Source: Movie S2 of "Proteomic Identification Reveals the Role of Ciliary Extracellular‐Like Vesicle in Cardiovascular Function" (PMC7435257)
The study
The authors examine membrane swellings on primary cilia, which they call ciliary extracellular-like vesicles (cELV), viewing single living cultured cells from the side, and apply fluid shear stress to them.

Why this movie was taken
It is the higher-shear recording (1.0 dyn/cm2); a companion movie uses 0.3 dyn/cm2. Left panel: label-free DIC image of one cell, with the cell and the Formvar support labelled; a green arrow marks the cELV on the cilium, and a black arrow gives the flow direction while flow is on (0:33 to 1:31, minutes:seconds). Middle panel: computer mask of the cELV (green dot). Right panel: output of the tracking software (red). The colours are computer-drawn, not fluorescence. Taken at 0.8 frames per second; the printed clock runs from 00:00 to 01:51. No scale bar is visible in the frames seen; the cell line is not named in the available text.

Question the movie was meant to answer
How do the position and shape of the cELV and the cilium behave before, during and after fluid flow?

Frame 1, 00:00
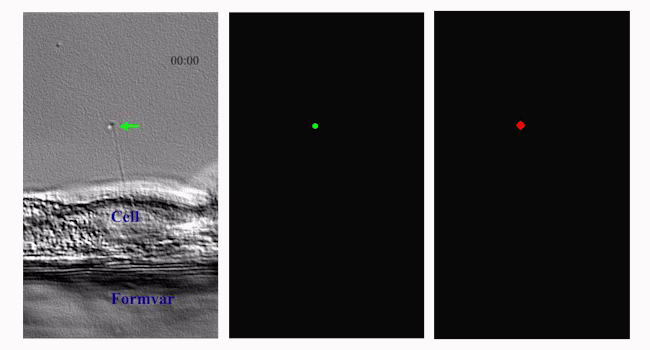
The cell holds a single primary cilium up into the fluid from its apical surface, the posture from which a flow-sensing cilium works. From other work, such a cilium is a microtubule axoneme, usually of nine doublets at its base and fewer toward its tip, without the motility machinery of beating cilia (PMC7583801). It is anchored by a basal body and sheathed in membrane continuous with the plasma membrane but different in composition (PMC8552149). Flow bends it passively, and the axoneme's stiffness and basal anchorage restore it. In many epithelial and endothelial cells, bending has been linked to calcium signalling, though how directly the cilium itself does this is debated (PMC7583801).

The cELV is a swelling of ciliary membrane, here at or very near the visible tip, where drag has the longest lever arm. A shear stress of 1.0 dyn/cm2 will test whether it stays attached, slides, deforms or is shed, and whether the shaft recovers afterwards.

No flow is marked yet, though one frame cannot show that the fluid is still. The shaft is thin and almost straight, leaning about 10 degrees from the perpendicular, and the cELV is a compact, rounded bead much wider than the shaft. That lean is a provisional starting posture. One frame also cannot show whether the bead is fixed in place, and DIC cannot reveal its contents or whether its membrane is continuous with the cilium's.

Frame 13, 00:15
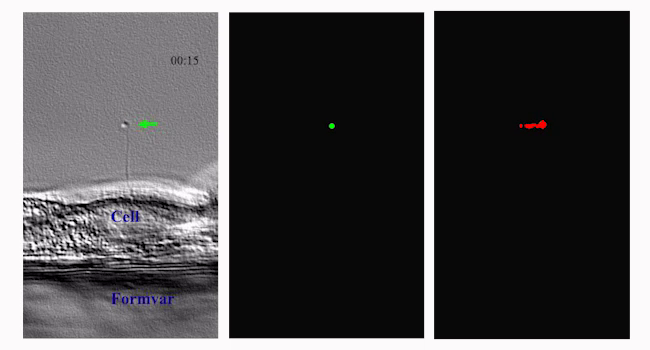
The cilium is mobile even before flow is marked: it swings from its initial lean, about 10 degrees, to almost upright, carrying the cELV sideways at nearly constant height above the cell. The bead stays rounded and at the tip, so it is neither sliding down the shaft nor being shed. The lengthening track records successive positions, not a stretching vesicle. Progress is uneven: an early shift with small reversals, a pause and slight return from 0:06 to 0:09, an advance from 0:10 to its farthest point at 0:14, then a small recoil by 0:15.

Because the shaft stays nearly straight while the cell body holds its place, most of the motion probably comes from pivoting at a compliant base. Thermal agitation could contribute, as could cortical actomyosin forces on the basal body, reported for other primary cilia (PMC7105448). A weak current is also possible. A speck higher in the fluid drifts steadily over the first few seconds toward the side of the cilium's initial lean, so that lean may partly be a current's push, and the return to upright its decay. Until that is settled, the baseline is better treated as a range of angles against which flow-driven deflection must be judged.

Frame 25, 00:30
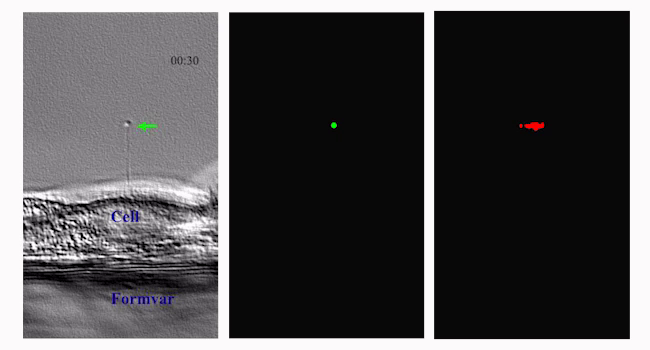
The cilium is now fluctuating about a near-upright posture rather than drifting in one direction. After 0:15 it tilts back partway toward its first lean, lingering there until about 0:23. It then makes its largest swing of the interval within about one second, passing upright to a slight opposite tilt at 0:25, recoils over the next few seconds and is almost vertical again at 0:30. These reversals make a steady residual current less likely and fit a weakly restoring, overdamped hinge at the base, probably jostled by thermal or cortical forces. Fluctuating currents could do the same, and the sampling is too coarse to separate these causes.

The cELV stays compact and at the tip through each reversal, so its attachment withstands this passive motion. The cell surface hardly moves, and no flow is marked yet. The accumulated track of the cELV scarcely widens after 0:15, as expected if the tip is revisiting the same limited range instead of travelling away.

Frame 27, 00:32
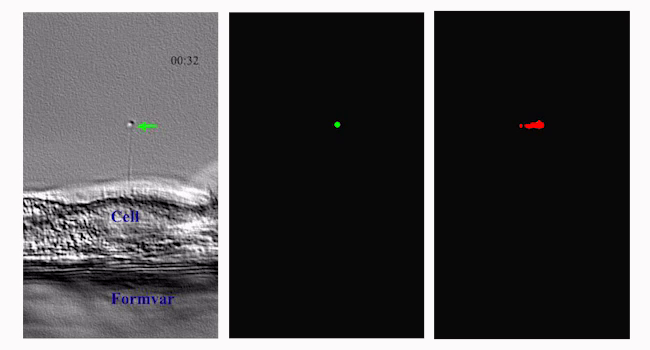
The cilium is still fluctuating without marked flow. It stays nearly upright from 0:30 to 0:31, then tips within about one second to the side opposite its first lean, much as it did at 0:25. The cELV rides this swing at almost constant height, still rounded and at the tip, while the shaft stays close to straight and the cell surface holds still. That again fits pivoting at a compliant base rather than bending of the axoneme or sliding of the swelling along it.

This is the last view before flow is due to be marked at 0:33. The tilt lies near the edge of the range already visited, so it probably belongs to the spontaneous motion, although a slight fluid disturbance as flow is started cannot be excluded. A flow response should therefore be larger, or held steadily to one side, compared with these brief reversing tilts.

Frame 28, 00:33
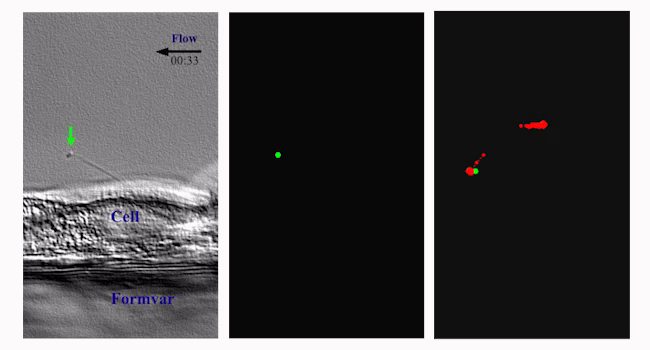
The cilium yields to flow almost at once. Within about one second of flow being marked, it swings from near-upright to a steep downstream tilt, roughly 60 degrees from the perpendicular, carrying the cELV far outside its pre-flow range and down to about half its former height above the cell. The swing follows the flow arrow, whereas the tilt at 0:32 was upstream, so that tilt was probably spontaneous.

Viscous drag on the shaft and cELV is the likely driver, since near-wall flow is faster farther from the cell. The visible shaft keeps nearly its full length and stays fairly straight, so rotation is concentrated at or near the base, where drag's bending moment is greatest. Basal pivoting and sharp proximal bending cannot be separated here.

The cELV remains at the tip, neither shed nor sliding. It looks smaller and fainter, but a focus change could explain that. The tracking panel seems out of step with the DIC view, so its lower position cannot be dated to this moment.

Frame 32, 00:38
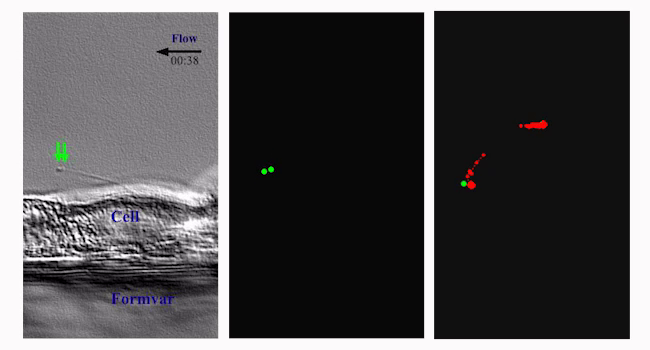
The cilium completes its collapse downstream and then settles into a flow-held posture. By 0:35 it has gone from about 60 to about 80 degrees from the perpendicular, so 0:33 caught it in transit. It then holds low over the cell, rising about 5 degrees by 0:38. Lying in slower near-wall fluid and nearly parallel to the stream, it presents less lever arm to drag, which probably now balances restoring torque from the base and axoneme. The visible shaft stays straight and keeps its length, so the compliance still appears to lie at or near the base.

The cELV remains at the tip but looks elongated along the shaft from 0:35, and is marked as two adjoining lobes. Drag may be stretching or constricting it. Alternatively, there may be two swellings that lay one behind the other in this view; because the cilium fell within the image plane, the fall alone would not uncover them, so it would also have had to roll or leave an out-of-plane lean. DIC shading also exaggerates paired edges. The lobes do not move steadily apart and neither leaves the cilium, so this is not yet shedding.

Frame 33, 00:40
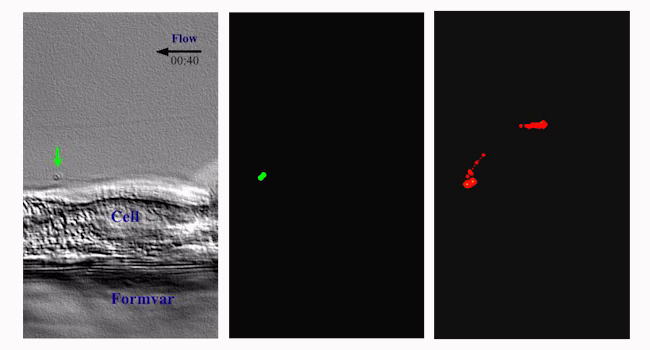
The cilium gives back the few degrees it had regained and is pressed still flatter, so its flow-held posture fluctuates rather than staying fixed. The cELV drops toward the apical surface, roughly halving its clearance, while moving only slightly downstream. The shaft, now faint, runs almost parallel to the flow. The cell and support shift slightly upward together, suggesting small stage or focus drift, but the cELV descends relative to both. Uneven drag acting against a compliant base probably explains the dip. Active adjustment by the cell is possible, though nothing here shows it.

The cELV's two lobes now lie closer together, marked as one joined, oblique outline, and DIC shows a rounded body with a smaller shoulder. This reversal weakens the idea of a steadily tightening neck. Elastic membrane recoil, rotation of two neighbouring swellings, or a focus change could each produce it. The swelling still sits at the tip, with no sign of shedding.

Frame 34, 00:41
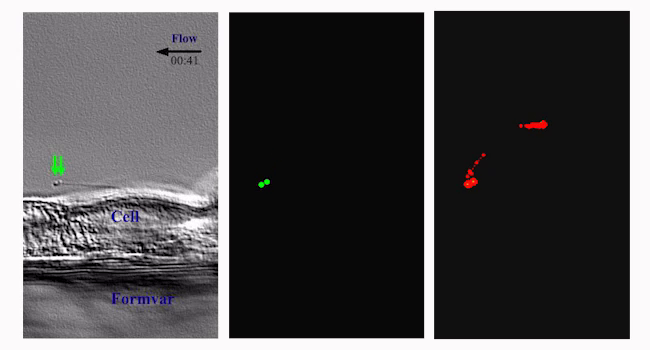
The cilium stays in its flow-held posture, lying almost parallel to the stream, about 85 degrees from the perpendicular, and the cELV again resolves into two lobes at its tip. The cELV and the apical outline drop by similar amounts, with clearance about the same, so the cilium is not being pressed flatter within this second. Much of this descent is probably imaging: the cell's texture and bright apical rim change as the shaft sharpens, indicating refocusing. With the cell looking much as it did at 0:38, however, the clearance is still only about half what it was then. The flattening at 0:40 was therefore real and has persisted.

The sharper shaft runs nearly straight from the cELV to the crest of the cell, so drag still appears to be borne by compliance nearer the hidden base. A larger distal lobe and a smaller proximal one now sit side by side along the shaft, marked separately. Their return after merging at 0:40 favours two neighbouring swellings, or one constricted swelling, seen at changing roll or focus. Drag could also stretch them apart, but both remain at the tip, so this is not evidence of shedding.

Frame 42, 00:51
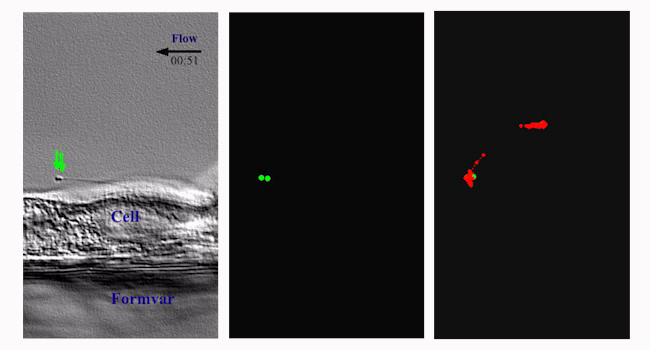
The cilium remains held downstream by flow, with only small fluctuations about that posture. It barely moves until about 0:47, then lifts slightly. By 0:50 the cELV has risen above the cell and the shaft slopes more steeply from its tip; by 0:51 part of that rise is gone. The cELV's downstream position hardly changes, so this is a small tilt, probably from uneven drag against elastic restoring torque, rather than recovery toward upright. The apical rim also broadens and cell texture shifts, so refocusing makes its true clearance uncertain.

The cELV keeps two lobes, sometimes level and sometimes oblique to each other. They look closer together at 0:51, arguing against progressive stretching or neck thinning under sustained shear. Small rotations of two neighbouring swellings, or of one constricted swelling, remain plausible. Both stay at the tip of a straight shaft of similar visible length, with no sliding or shedding after roughly 18 seconds of flow.

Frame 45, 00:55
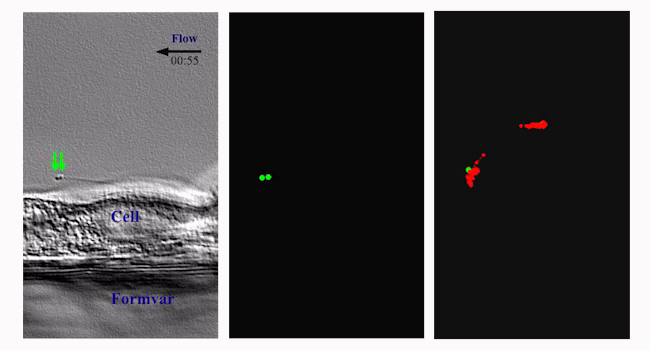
The cilium simply holds its flow-bent posture. From 0:51 to 0:55 the cELV dips and rises by no more than its usual jitter, and the faint shaft keeps the same shallow slope toward the crest of the cell. With the apical outline also nearly still, this steadiness suggests that drag and the elastic restoring torque from the base and axoneme are close to balance. About 22 seconds into flow there is no visible creep toward the surface and no straightening against the stream. Any slow stiffening or softening of the cilium is therefore too small to see here.

The two lobes of the cELV remain side by side at the tip, with almost unchanged marked spacing. This again argues against progressive stretching, although a thin neck between them would be hard to resolve. The tracker's marked point shifts across its cluster without a matching swing in DIC, so it does not indicate a change in the cilium.

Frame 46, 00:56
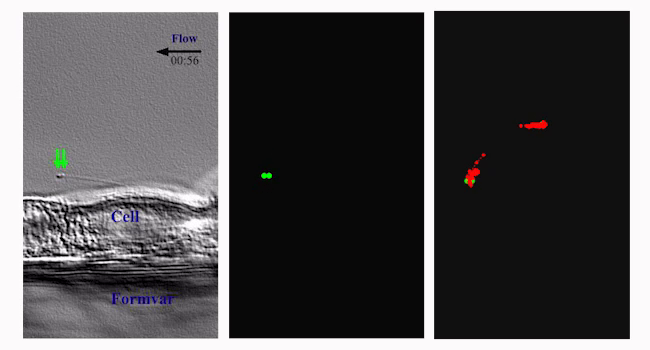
The cilium keeps its flow-held posture but is lifting very slightly within it. Over about one second the cELV rises a little and shifts a trace upstream, adding to a similar small rise by 0:55; together they amount to about 3 degrees of tilt since 0:53. The layers supporting the cell hardly move, so this is motion of the cilium. The apical outline sinks and the cell's texture changes, however, so refocusing exaggerates the apparent gain in clearance. The shaft is now clearer, and can be followed as a nearly straight line down to the crest of the cell. This again places most of the bending close to the hidden base and not along the exposed axoneme. A brief easing of drag, letting the elastic torque raise the tip, would suffice to explain the lift.

The cELV's two lobes sit slightly closer together and nearly touch in the mask. The difference is within their earlier variation, so it could reflect focus or a small rotation, and it gives no sign of a lengthening neck. Both remain at the tip about 23 seconds into flow.

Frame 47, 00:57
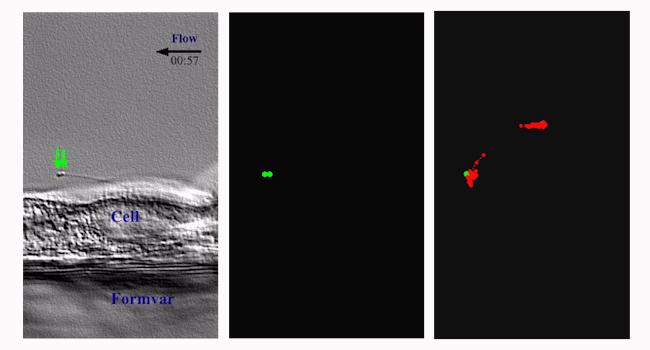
The cilium continues a slow, small lift against the flow. The cELV rises by another trace with almost no movement along the stream, the third small rise in succession, and the shaft slopes a little more steeply toward the crest of the cell. Since 0:53 the cilium has tilted up by about 4 degrees. The support beneath the cell moves much less than the cELV, so drift does not account for it. Drag that has weakened slightly, with elastic torque from the base raising the tip, is the likely cause; active straightening by the cell is possible but nothing here shows it. Less of the proximal shaft can be followed, but the apical rim has broadened over it with refocusing, so the cilium has probably not shortened or bent at a new place.

The cELV's two lobes remain paired at the tip with much the same spacing, neither sliding nor being shed about 24 seconds into flow. The tracker's point moves to the upstream-facing or downstream-facing edge of its cluster independently of the DIC view, so it adds no evidence of a swing.

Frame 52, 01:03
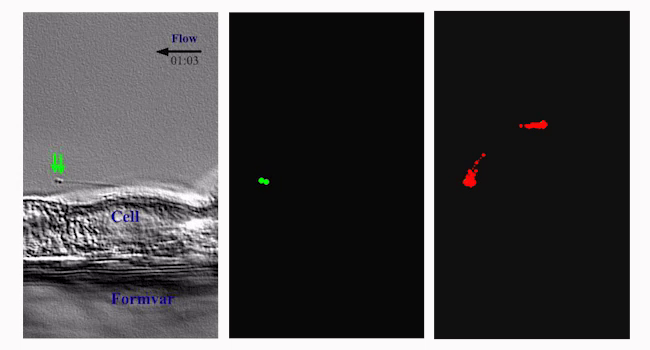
The cilium bobs about its flow-bent posture, so it is not lying fixed in it. The cELV reaches the top of its slow lift at 0:58, drops sharply toward the apical surface by 1:00, a tilt of about 8 degrees, partly rebounds at 1:01 and sinks again by 1:03. The support layers hardly move, so most of this is tilting of the cilium relative to the cell. The shaft flattens with each descent and steepens with the rebound, as expected for a nearly straight rod rotating about a hidden, compliant base. Uneven drag against elastic restoring torque is the likely cause, with thermal agitation perhaps contributing. Any balance between drag and elastic torque is therefore an average over such swings.

The cELV looks compact at 1:00, then shows two lobes again, spaced wider at 1:01 and 1:02 than at 1:03. This reversible change suits altered orientation, focus or small elastic deformation better than progressive pinching. About 30 seconds into flow, it remains at the tip.

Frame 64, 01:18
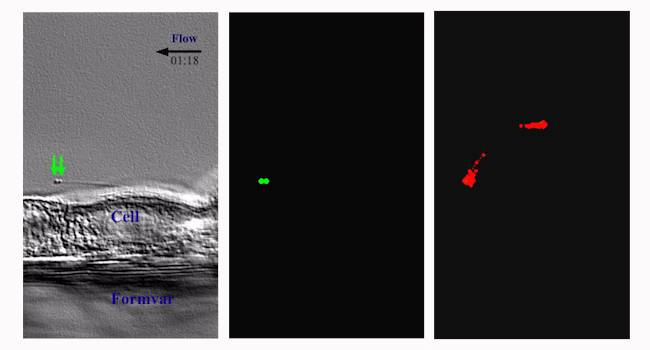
The cilium keeps fluctuating around its flow-bent posture without drifting away from it. The cELV dips slightly by 1:08, lifts to its highest point of the interval at 1:13, drops again by 1:16 and ends at 1:18 almost where it began. The apical surface and support stay nearly still, so the lift is a real tilt of a few degrees. The shaft steepens and the tip moves slightly upstream as it rises, again fitting a nearly straight rod turning near a hidden base.

These swings probably stay small because lifting carries the tip into faster fluid, where greater drag pushes it back down, while elastic torque from the base and axoneme resists further flattening. The posture is unchanged about 45 seconds into flow, so no progressive yielding or active straightening is detectable.

The cELV's lobes go from oblique to level, with spacing that varies reversibly. This suits small rotations or focus changes, with no visible sliding, progressive pinching or shedding.

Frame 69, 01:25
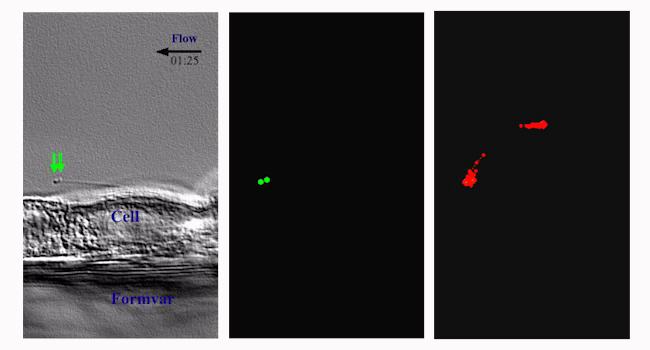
The cilium holds its flow-bent posture more quietly than before, with drag and elastic restoring torque close to balance about 52 seconds into flow. From 1:18 to 1:22 the cELV hardly moves. It rises by a trace at 1:23 and settles by 1:25, while the shaft keeps the same shallow slope and the cell stays still. No progressive yielding or straightening appears.

The cELV changes more than the shaft. Its two lobes lie level through 1:23, then by 1:25 turn oblique, with the distal lobe lower and slightly farther from a fainter proximal one. The shaft rises toward its tip, so this opposite slope means the lobes do not simply follow the shaft axis. Two off-axis swellings rolling slightly, or local flexing of soft tip membrane, could explain this, though changing focus may alter the fainter lobe. Similar tilts have reversed before, and both lobes remain at the tip, so this is not evidence of pinching or shedding.

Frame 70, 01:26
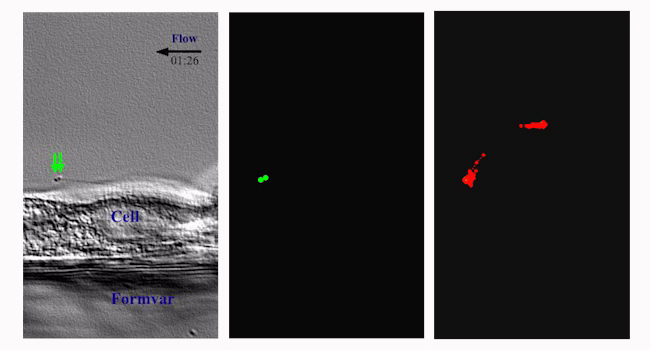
The cilium keeps its flow-bent posture about 53 seconds into flow, with drag and elastic restoring torque still close to balance. The cELV rises by only a trace without moving along the stream. The shaft may slope slightly more steeply while the cell's base holds level, so a tiny upward tilt is possible. However, the apical rim broadens and the cell's texture changes, which points to refocusing and makes the real lift uncertain. That rim also covers more of the proximal shaft, so its shorter visible length does not show shortening or a new bend.

The cELV's two lobes stay oblique but now sit closer together, and the proximal lobe, faint at 1:25, is as distinct as the distal one. Its faintness then was probably a focus effect, and the slight widening of the gap has reversed. This again fits small rotation or elastic flexing of tip membrane rather than a thinning neck, and both lobes remain attached.

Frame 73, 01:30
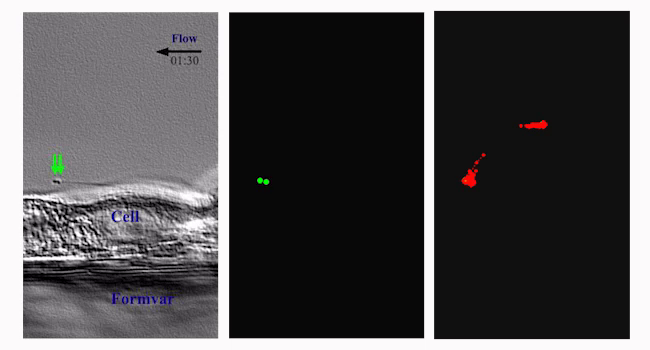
The cilium sinks slightly and then holds its flow-bent posture, with drag and elastic restoring torque again near balance about 57 seconds into flow. The cELV drops a little toward the apical surface by 1:27 and barely moves afterward. Because the support stays nearly level and the shaft's slope becomes shallower, this is probably a small real tilt, which makes the slight lift at 1:26 more likely real too. The shaft remains nearly straight.

The cELV's lobes continue to reorient: oblique with the distal lobe lower at 1:26, level at 1:27 and 1:28, then distal lobe slightly higher by 1:30. This turn is larger than the shaft's tilt, supporting rolling of off-axis swellings or flexing of soft tip membrane, though focus may contribute. Their separation shows no sustained widening, and both stay at the tip.

This is the last view before flow is due to stop, when recoil can test whether the long deflection was elastic.

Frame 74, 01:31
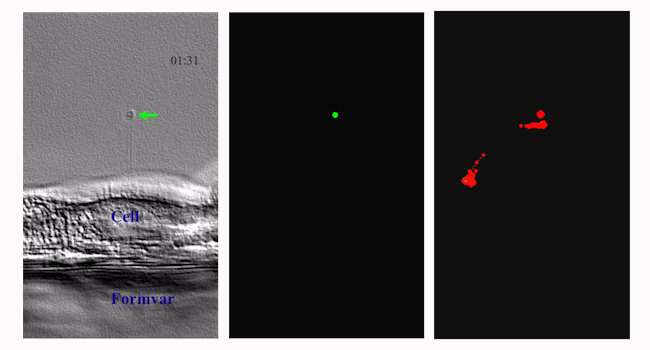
The cilium springs back to upright within about one second of flow stopping, so nearly all of its 58-second deflection was reversible. As drag vanishes, torque stored in the bent axoneme and basal anchorage can turn the shaft through roughly 80 to 90 degrees. A brief backflow could assist, and sampling cannot resolve the path. The straight shaft shows no obvious residual bend. In other flow experiments, cilia often return slowly or not fully (PMC3555858, PMC4736039), so this recovery is brisk. I earlier called that hinge weakly restoring; this recovery suggests it restores more firmly than that implied, unless backflow did much of the work.

The cELV returns with the tip as one body, though out of focus, neither left behind nor shed. Its two marked lobes are gone on release, so their separation depended on flow or on viewing angle: either one swelling constricted by drag has relaxed, or two swellings now lie one behind the other. The cELV sits about 15 percent higher than before flow. Growth of the cilium that fast is implausible. More likely the shaft has come back closer to the image plane, and its earlier height was foreshortened by a lean toward or away from the viewer; the changed focus of the cELV fits that.

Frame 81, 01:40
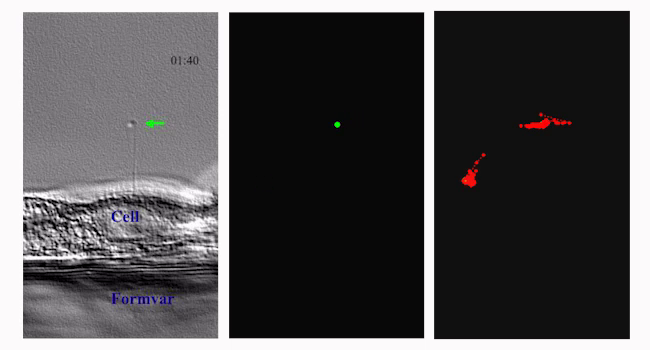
The cilium overshoots its upright posture after release, then relaxes slowly. By 1:32 it leans about 20 degrees upstream, beyond its pre-flow range, so 1:31 caught it in transit. A thin rod in viscous fluid has too little inertia to swing past on its own, so brief backflow as tubing or chamber pressure relaxes is the likeliest driver, although no tracer is visible to show it. It returns unevenly: halfway within about three seconds, nearly stalled from 1:35 to 1:38, then a quick step to near-upright by 1:40. Fading backflow and elastic torque probably account for the first part; slow viscoelastic recovery at the base or spontaneous fluctuation could contribute. Overcorrection after flow has been reported for other primary cilia and read as possible mechanical adaptation (PMC3555858).

The visible part of the shaft stays essentially straight during the lean, so it still turns about its base. The cELV sits slightly upstream of the shaft's line while the cilium leans, and downstream of it again by 1:40, so the faint distal tip probably flexes or an off-axis cELV rolls.

The cELV stays attached as one compact body; its brief irregular outline at 1:32 may reflect motion or focus. Back near upright, it has returned to about its pre-flow height, so its extra height at release was not lasting.

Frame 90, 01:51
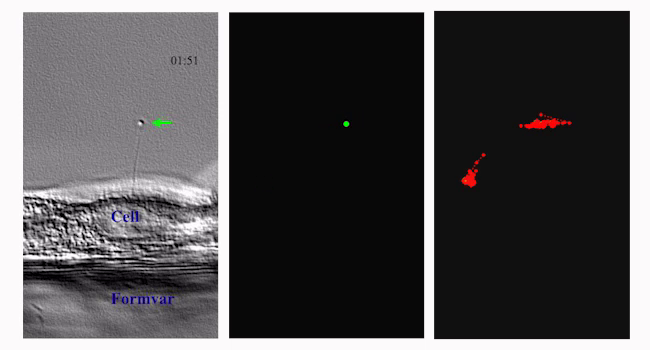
The cilium has returned to fluctuating about upright, as it did before flow. From 1:40 it eases to a slight downstream lean of about 5 degrees and stays there until about 1:45. It passes upright at 1:47, falls back downstream at 1:48, then flips within about one second to roughly 10 degrees upstream at 1:50 and gives back a little by 1:51, while the cell holds still. That last flip is nearly twice the largest single swing before flow. These reversals do not fit a simple decay of backflow or of stored bend. Thermal or cortical forces on a compliant base probably drive them, though residual currents remain possible. It also means some of the 1:32 to 1:40 return may have been spontaneous.

The cELV stays at the tip as one compact body, at nearly constant height. It looks sharper from 1:45, probably through focus. About 20 seconds after flow, neither loss of the cELV nor a lasting downstream set is visible, so the large deflection was essentially reversible here. DIC cannot exclude subtler membrane changes or release of material below its resolution.

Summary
The primary cilium behaved as a flexible, elastic lever anchored in the cell, with the cELV attached at its tip. From 0:00 to 0:32, without marked flow, it swayed between about 10 degrees downstream and 5 degrees upstream, probably through thermal or cortical forces, with a weak early current possible. At 0:33 drag swung it to about 60 degrees downstream, and by 0:35 it lay about 80 degrees from the perpendicular. It was pressed flatter at 0:40, then fluctuated between roughly 78 and 88 degrees until 1:30, with drag on average balanced by elastic torque and no further progressive yielding or straightening. The shaft stayed fairly straight, so most bending lay near the hidden base. The rounded cELV appeared as two lobes for most of the flow period. When flow stopped at 1:31, the cilium sprang upright and the cELV looked single again. The cilium leaned about 20 degrees upstream at 1:32, with its visible shaft still straight. It neared upright by 1:40 and resumed swaying until 1:51, including a rapid flip between 1:48 and 1:50. No calcium or other signalling was recorded.

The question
The movie answers clearly for position and partly for shape. Before flow, the cilium is nearly straight and sways near upright, with a compact tip cELV (0:00 to 0:32). During flow, it is held almost flat downstream, and the cELV usually shows two lobes whose spacing and orientation vary (0:33 to 1:30; see 0:38, 0:56 and 1:25). Afterward, both recover quickly, apart from an upstream overshoot (1:31 to 1:51). Neither sliding nor shedding is visible. In the 0.3 dyn/cm2 companion movie, by contrast, the cilium stays close to upright under flow while its cELV climbs from near the base toward the tip, so a cELV need not be fixed at the tip. Each movie shows one cell, and those cilia differ in length as well as shear, so the pair cannot establish dose dependence. Whether the lobes are one deformed cELV or two neighbouring swellings remains unresolved by DIC.

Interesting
1. The cELV's two lobes appear with flow and vanish on release. They could mean reversible constriction by drag, or two swellings that lie one behind the other at rest; tilting within the image plane would not uncover these, so a roll or out-of-plane lean would be needed. I am confident of the timing, not the cause. Fast three-dimensional imaging of a ciliary membrane marker, with fixation under flow for electron microscopy, could distinguish these.

2. The cilium overshoots upstream at 1:32 and returns unevenly by 1:40. Backflow is likely, because a thin cilium has little inertia, but no tracer shows it. Overcorrection after flow has been reported for other primary cilia and taken as possible mechanical adaptation (PMC3555858), and spontaneous or viscoelastic motion may contribute to the return. I am confident of the lean and moderately so of backflow. Tracer beads near the cilium and a gradual flow stop would test it.

3. The cilium sways before flow and again afterward, with its fastest spontaneous swing, about 15 degrees within about one second, coming after flow. This suggests a compliant anchorage stirred by thermal or cortical forces; actomyosin-driven basal body motion is known to contribute in other cells (PMC7105448). The swaying is clear, but its driver is unknown and residual currents are possible. Faster tracking alongside nearby beads, before and after inhibiting myosin II or depleting ATP, could separate these sources.

